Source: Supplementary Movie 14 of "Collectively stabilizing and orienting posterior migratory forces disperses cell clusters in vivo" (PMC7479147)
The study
The authors use two-photon imaging of living Drosophila embryos to study how primordial germ cells (PGCs) leave their cluster and migrate, and what RhoA and myosin II do in this.

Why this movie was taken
It belongs to an optogenetic test on PGCs migrating individually in the mesoderm at stage 11, after leaving the cluster. PGCs express a membrane anchor, CIBN-pmGFP (grey here, outlining the cells), and RhoGEF2-CRY2-mCherry (not shown), which light should bring to the membrane to activate RhoA locally. A box of about 5 by 10 µm at the leading edge of a PGC is pulsed with 950 nm light; imaging uses 1010 nm to avoid activation. Control PGCs carry CIBN-pmGFP only; this file is probably the full system, but its own legend was not available. Single Z slice; in the matching figure anterior is to the right. Frames about 30 s apart; printed clock 0.0 to 4.0 min. No scale bar seen.

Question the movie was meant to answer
How do the shape and movement of a migrating PGC behave after a local light pulse at its leading edge?

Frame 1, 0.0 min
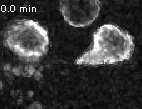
These are primordial germ cells that have left their cluster and now migrate one by one through the mesoderm toward the somatic gonad. They are thought to move by keeping the two ends of the cortex different: other work on Drosophila germ cells finds RhoA active and RhoGEF2 enriched at the rear, with retrograde cortical flow carrying the cell forward (PMC9473612). RhoA, through Rho kinase, activates myosin II, so stronger contraction at the rear can pull in the tail and let the front expand. The experiment challenges that asymmetry. CIBN-pmGFP anchors at the plasma membrane, and a light pulse should make it capture RhoGEF2-CRY2, switching on RhoA at the leading edge. If contractility sets polarity, that edge should retract and the cell might turn around.

At present one germ cell is clearly polarised, with a rounded body holding a dark, probably nuclear, interior and a tapered process extending toward the posterior, if anterior is to the right. A single frame cannot say whether this process is a retracting tail or a protrusion; a tail is my guess, which would put the front on the broad opposite side. Its two neighbours are rounder, with no obvious process in this slice. Bright CIBN-pmGFP stretches report membrane amount or folding, not RhoA activity. No target box is drawn in this frame, so this is probably the resting state before the pulse.

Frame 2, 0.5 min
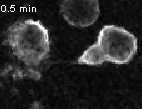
The polarised germ cell carries its body away from the tapered process, anteriorly in the assumed orientation, while the process stays attached behind. Its broad face advances by about a tenth of the body's width and the concave shoulder moves the same way, but the tip of the process shifts less. The cell beyond it does not shift and the round neighbour moves less, so tissue drift cannot account for all of this. The interval supports the tail reading, with the broad side as the front: probably the rear cortex squeezes cytoplasm forward and the tail lags. No target box has been drawn yet, so this is probably the cell's own migration before any light pulse, a baseline for what follows.

The process has also thickened, and a notch on its underside now partly separates it from the body. A contractile neck could form this, but so could cytoplasm refilling the process or a change in the plane of section, and myosin is not labelled. The rounder neighbour roughly keeps its place while its lower outline blurs, probably because its membrane tilts through this slice.

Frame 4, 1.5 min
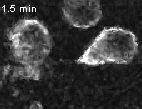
The light pulse now falls on the broad face of the polarised germ cell, and by the next image the cell has stopped advancing. The target box, shown at 1.0 min, covers roughly the anterior third of this cell apart from its foremost rim, and the round neighbours lie outside it. The authors thus treat the broad side as the leading edge, which agrees with the process being a tail. The image under the box is the 0.5 min one, so the cell's shape during the pulse is not seen.

At 1.5 min the front holds where it stood at 0.5 min, after having gained about a tenth of the body's width in the 30 s before that. The narrow tail has merged with the body into one broad wedge: the neck's notch and concave shoulder are gone, the sides are nearly straight, and the pointed tip keeps its place. Probably cytoplasm has flowed back into the tail. RhoA-driven contraction at the pulsed front could push it there, but relaxation of the neck, or a shifted section, would look similar. The front has halted rather than retracted. CIBN-pmGFP is stronger around the tip, perhaps from gathered membrane, and weaker along the pulsed front; bleaching by the pulse or a tilted membrane could explain that, so it does not show RhoA.

The neighbours stay rounded and in place; the patchier CIBN-pmGFP in one probably reflects membrane crossing the slice obliquely.

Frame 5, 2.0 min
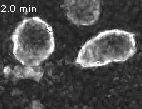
The polarised germ cell is redistributing its volume toward its tail, the first hint after the pulse that its polarity may be reversing. The pointed process has filled into a much wider end, nearly doubling in breadth, though a corner remains at its lower edge; its upper side now bulges outward. The pulsed front narrows and its edge draws back slightly, by about half a micrometre if the target box is 5 µm wide, and the dark, probably nuclear, zone lies further posteriorly. The posterior limit itself has hardly advanced, so the cell is changing shape more than travelling.

This pattern would fit RhoA-driven myosin contraction at the front pushing cytoplasm into a weaker posterior cortex. The delay of about a minute after the pulse is plausible: in cultured cells, recruiting a RhoA-activating GEF domain brings in actin and then myosin, and retraction is not visible by eye before 1 or 2 min (PMC12113259). Relaxation of the rear alone could also swell it, and myosin is not labelled. The old tail may be becoming a front, but that needs outward advance to show it. The bright CIBN-pmGFP patch at the tip has thinned, as expected if gathered membrane unfolded.

The round neighbour's membrane is suddenly crisp, so the section has probably shifted and the small front retraction remains tentative. That neighbour's outline also lies about a tenth of its width further anteriorly, but the same section change could produce this.

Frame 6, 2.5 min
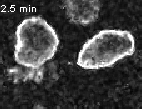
The polarised germ cell continues to shift volume within its outline, without yet travelling toward its former tail. Its underside fills outward, so the concavity there becomes a smooth bulge, while the lower corner of the pulsed front draws in and that end narrows. Since the anterior limit retreats only slightly and the posterior limit does not advance, reversal remains unproven; the former tail still ends in a corner rather than a rounded protrusion. RhoA-driven contraction at the pulsed front could push cytoplasm back this way, but passive rounding or a tilted section could look alike.

The round neighbour, which lay outside the target box, shifts anteriorly by roughly a tenth of its width: its anterior side bulges while its posterior side follows and flattens. The other cells do not share this shift, so it is probably migration or shape change of that cell. Its lower membrane now closes sharply, probably because the section cuts it more squarely. No contact or signalling between these cells is shown.

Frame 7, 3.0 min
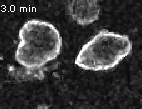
The polarised germ cell keeps drawing back its pulsed front, now more clearly: the anterior limit retreats by about one-twentieth of the cell's length, and the upper corner of the front pulls in most. The underside fills further and the dark, probably nuclear, zone continues to shift posteriorly. The posterior corner advances by a similar small amount, but only to about where it stood at 2.0 min, and it sharpens to a point rather than spreading as a rounded protrusion. An early reversal is plausible but not established. RhoA-driven contraction at the pulsed front could push the contents rearward. The slightly weaker CIBN-pmGFP along that front does not argue against this, since it reports membrane, which may simply tilt through the section there.

The round neighbour moves the other way, continuing anteriorly, so whole-tissue drift cannot explain both shifts. Its anterior side advances while the upper part of its posterior side follows; the lower posterior lobe lags, deepening an indentation where CIBN-pmGFP is bright. Local cortical contraction could pinch the membrane there, but folding around a lagging, perhaps adherent, rear would look the same. This makes its movement at 2.5 min more likely to be real migration.

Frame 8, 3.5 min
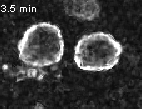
The polarised germ cell now clearly collapses its pulsed front, the largest change so far: the anterior limit draws back by about one-seventh of the cell's length in about 30 s, and the upper part of the front by more. Taking the target box as 5 µm wide, that is about 2 µm. The posterior end gives up its point and fills into a broad, blunt face, mostly on its upper side, so the cell becomes nearly round. Its area in this slice falls only slightly, which favours redistribution of contents over a cell simply leaving the section. RhoA-driven myosin contraction at the pulsed front probably pushes cytoplasm into the former tail, but a general loss of polarity could also round the cell. The posterior limit barely advances, so reversed migration is still unproven, and the sharpened point at 3.0 min was not a lasting protrusion. CIBN-pmGFP strengthens at the retracted front, as expected if spare membrane gathers there.

The round neighbour keeps edging anteriorly. Its lagging posterior lobe catches up and the indentation smooths out, which fits a rear that released better than a sustained constriction.

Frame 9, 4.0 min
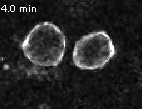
The polarised germ cell keeps pulling in its pulsed front. The anterior limit retreats by about another seventh of the cell's length and the lower anterior side draws in most, while the posterior limit gains almost nothing. The cell ends short, slightly oblique and without a clear new leading edge, so the movie shows front collapse and loss of polarity rather than established reversed migration. Its dark, probably nuclear, zone now sits near the middle of the cell, whereas it lay toward the front when the cell was advancing. CIBN-pmGFP stays brightest along the retracted edge, consistent with gathered membrane there. Retraction of the very edge that was boxed, some 3 min after the pulse, fits RhoA-driven myosin contraction there, probably displacing contents rearward, but neither RhoA nor myosin activity is reported.

The cell's area in this slice is now smaller, and the third cell disappears while membrane signal dims everywhere, so a section shift probably exaggerates the shrinkage.

The round neighbour brings its rear forward again, with a slightly smaller anterior gain, leaving a bright membrane point behind. Its opposite movement argues against common drift. It lay outside the target box, so it shows that a germ cell here can keep moving anteriorly without a pulse, though it is not a matched control.

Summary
These primordial germ cells migrate individually, probably by keeping cortical contraction stronger at the rear, where RhoA is active and RhoGEF2 is enriched in migrating germ cells (PMC9473612), so that the front can expand. At 0.0 min one cell is polarised, with a broad body and a posterior process (if anterior is to the right). Its body advances anteriorly by 0.5 min while the process lags, which supports reading the process as a tail. At 1.0 min a target box marks the light pulse over roughly the anterior third of this cell. By 1.5 min the advance has stalled and the tail has widened into the body. From 2.0 to 3.0 min the cell fills posteriorly as its anterior end narrows and draws back. That end then collapses at 3.5 and 4.0 min, leaving a short, nearly round cell. From 1.5 to 4.0 min the anterior limit retreats about 5 µm and the posterior limit gains about 1 µm, taking the box as 5 µm wide, so the body shifts rearward mainly by front retraction. RhoA-driven contraction at the pulsed front would explain this, but the movie shows only membrane. Meanwhile the round neighbour, outside the box, moves anteriorly, perhaps from 2.0 min and clearly from 2.5 min, so common drift cannot explain both cells.

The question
After a pulse at its leading edge, the germ cell stops advancing within about 30 s of the marked pulse, draws that edge back slightly after about 1 min, and collapses it strongly at 2.5 to 3 min. It loses its elongated polarity and its body shifts posteriorly, but no lasting new leading edge forms, so migration is halted and its displacement reversed while sustained reversed migration is not shown. The place and timing fit local RhoA activation; in cultured cells, recruiting a RhoA-activating GEF domain can cause retraction within minutes, but also protrusion when the GEF is abundant (PMC12113259). Causation is not proven by this cell alone, because RhoGEF2, RhoA and myosin are not visible. In Supplementary Movie 15 of the same paper, two germ cells boxed at their fronts at 1.0 min do not collapse and keep moving anteriorly. They are probably the CIBN-only controls, though that legend was not available, and they argue that light alone does not make the front retract. Section shifts probably exaggerate the final shrinkage, though not the posterior displacement.

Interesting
The posterior tip stays almost in place from 0.0 to 3.0 min while the rest of the cell is remodelled. It may be anchored to mesoderm (moderate confidence that it is held, low that adhesion holds it), which could be why a collapsing front does not turn into reversed travel. Imaging E-cadherin or integrin there, or cutting the tip with a laser, would test this.

The cell's contents refill the tail before its front clearly retracts. Contraction at the front may first raise pressure that opens the tail, or the rear may relax (low confidence in either). A myosin reporter at both ends, imaged every few seconds after the pulse, would show which end changes first.

The round neighbour indents at its rear by 3.0 min, then smooths and keeps a bright membrane point at 4.0 min. Its rear may release in steps and gather membrane into a tail (moderate confidence in the sequence, low in the mechanism). Volumetric imaging with a myosin reporter and an adhesion marker would separate contraction from a lagging attachment.

Small CIBN-pmGFP-positive bodies lie beside that neighbour throughout. They could be shed germ-cell fragments, or blebs and protrusions grazed by the slice (low confidence). Z-stacks would show whether they connect to a cell, and a mesoderm membrane label whether somatic cells engulf them.

